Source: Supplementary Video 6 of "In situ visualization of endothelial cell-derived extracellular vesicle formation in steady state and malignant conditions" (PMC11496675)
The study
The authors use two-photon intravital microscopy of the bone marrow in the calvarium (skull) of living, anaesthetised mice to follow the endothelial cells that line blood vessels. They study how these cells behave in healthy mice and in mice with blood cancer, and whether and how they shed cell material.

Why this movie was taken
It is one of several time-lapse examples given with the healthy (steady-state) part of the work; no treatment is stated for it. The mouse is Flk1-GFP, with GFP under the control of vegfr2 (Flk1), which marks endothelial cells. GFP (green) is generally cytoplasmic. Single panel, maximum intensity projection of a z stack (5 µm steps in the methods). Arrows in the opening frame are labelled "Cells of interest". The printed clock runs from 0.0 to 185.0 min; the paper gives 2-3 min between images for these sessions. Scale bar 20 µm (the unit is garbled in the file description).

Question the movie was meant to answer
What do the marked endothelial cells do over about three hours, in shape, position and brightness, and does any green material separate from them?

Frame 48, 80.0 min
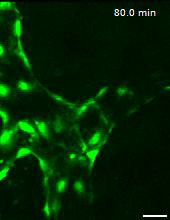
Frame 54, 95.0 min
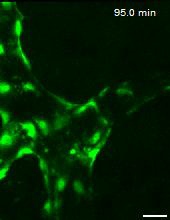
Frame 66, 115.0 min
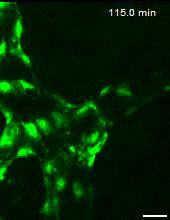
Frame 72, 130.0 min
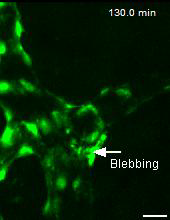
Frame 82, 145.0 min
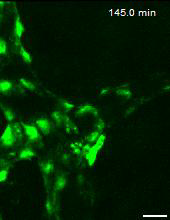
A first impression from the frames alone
Several endothelial cells build, round off and then reopen a rim around one unlabelled space about 20 µm across. Seen: from about 72.5 min strands and cell bodies outline a dark space. The opposite-wall cell bends into an arch, a thin side body appears, and by 120-157.5 min the rim covers most of the outline. By 165 min the arched cell shortens and the rim opens. The space keeps roughly its size while the cells forming its edge change. Inference: a constant size with changing cells suggests moulding around an object such as a large haematopoietic cell, or a forming tissue pillar or side opening. Known: sinusoidal endothelium can engulf megakaryocyte protrusions (PMC8063926). Neither the lumen nor blood cells are labelled, so a side branch seen in section remains possible.

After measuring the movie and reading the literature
Vessel-lining cells may briefly bridge a branch mouth
In one event in one movie of living mouse bone marrow, a green strand appears across the mouth of a side branch next to a fragmenting vessel-lining cell, draws inwards for about 80 minutes and comes apart, but the flattened image cannot show whether it truly crosses the vessel.

This is one event in one field, and the test that would settle it, a cross-section of the z stack with a plasma dye, cannot be run on a flattened movie.

The movie shows a marrow vessel junction with a branch running to the right. At first nothing green joins the cell on the upper wall to the marked cell on the lower wall. From about 65-80 min a faint strand appears across the branch mouth. Its weakest point rises from 2-9 grey levels to 21-26 at 80-95 min, sags to 12-22, and reaches 29-56 at 120-157 min. The upper-wall cell bends into an arch and a small body thickens in the strand. Between 157.5 and 165 min the link falls to 11, and by 180 min to baseline, leaving two shortened, rounded bodies. The build-and-reopen sequence is real in the projection.

Two parts of the first reading fail. The rim is a horseshoe: its left side does not exceed its earlier level while the right side is closed. And the space is not constant: its height falls from about 25 to 18-20 µm and its right edge moves about 7.5 µm inward, although its width first grows from 20 to 23 before falling to 15-16. Moulding round a fixed object therefore loses its support; a deforming blood cell is not excluded. The interior was as dark as other vessel space before the rim formed.

Some measurements go against a local event. Cells elsewhere in the field change as much as the ring does, and the branch pattern itself changes during reopening. A depth shift is thus less likely for the build-up, where the branch keeps its pattern, than for the opening.

My preferred reading is that cells beside a fragmenting neighbour form or expose a strand, draw in, and part. Retracting cells on the vessel roof or floor would leave the same outline. Supplementary Fig. 4d shows this field as a single 5 µm slice in which the marked cell is sharp but the right rim is dim, suggesting different depths. Whether the dying cell causes anything is untested.

None of five other movies shows a matching bridge. Two offer loose resemblances, a small loop in Video 2 and a curling cell in leukaemia Video 13.

The paper calls such a cell apoptotic-like and does not mention the rim. The nearest known result is pillars that rupture in zebrafish veins, then endothelial retraction during developmental pruning. I found no report of a temporary bridge in adult marrow, but the search was short.

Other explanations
1. Roof or floor cells seen in projection (25%): thin sheets draw back and thickened edges outline a window, with no bridge. FOR: dim rim in the S4d slice; interior as dark as vessel space from the start. AGAINST: nothing decisive; untested without the stack.
2. Depth drift or focus change (12%). FOR: field-wide fall in correlation, loss of one lower cell around 130-135 min, poor branch correlation during reopening. AGAINST: branch pattern kept during build-up, and ordered inward movement.
3. Moulding round an unlabelled blood cell such as a megakaryocyte (10%). FOR: size of 15-25 µm; megakaryocytes enter sinusoids as large protrusions (PMC6211653) and endothelium engulfs them (PMC8063926). AGAINST: constant size, the evidence offered, fails; the rim is open on the left; no marker. A cell that is squeezed or leaving could also shrink, so not excluded.
4. Durable tissue pillar or new side opening (3%). AGAINST: the strand disappears within the movie and the branch walls were there before it.

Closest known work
Nearest: PMC10706262 (passages opened), live zebrafish caudal vein pillars and meshes; many pillars disappear by rupture or fuse back with the wall. Same: endothelial strand in a venous lumen, then loss. Differs: embryo, pillars ≤4 µm that last hours without shape change. Left as new, if the strand is truly transluminal: adult healthy marrow, a strand that draws in, beside a fragmenting cell.
PMC4401640 (passages opened): developmental vessel regression by lumen narrowing, endothelial retraction and ring-like junctions. Differs: development, full branch loss, largely death-independent.
PMC6211653 (passages opened): megakaryocyte large protrusions into marrow sinusoids, the moulding rival; megakaryocytes labelled.
PMC8063926 (passages opened): endothelial engulfment of megakaryocyte protrusions in fixed marrow; no time course.
PMC4401649, PMC3795766 (abstracts only): zebrafish pruning.

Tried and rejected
Duplicate frames removed; arrow frames flagged (spikes at 50 and 165 min are arrows). Closed-region area unusable because the space leaks. Angular coverage at a fixed threshold (0.83-0.94 at 115-170 min) favours a nearly closed rim, but it counts any green within 15 µm and gives 0.36-0.50 at most times before 45 min, so path strength was preferred. Interior brightness does not separate plasma, cell and empty slice. Constant-size argument rejected. Local-only change not established by correlation.

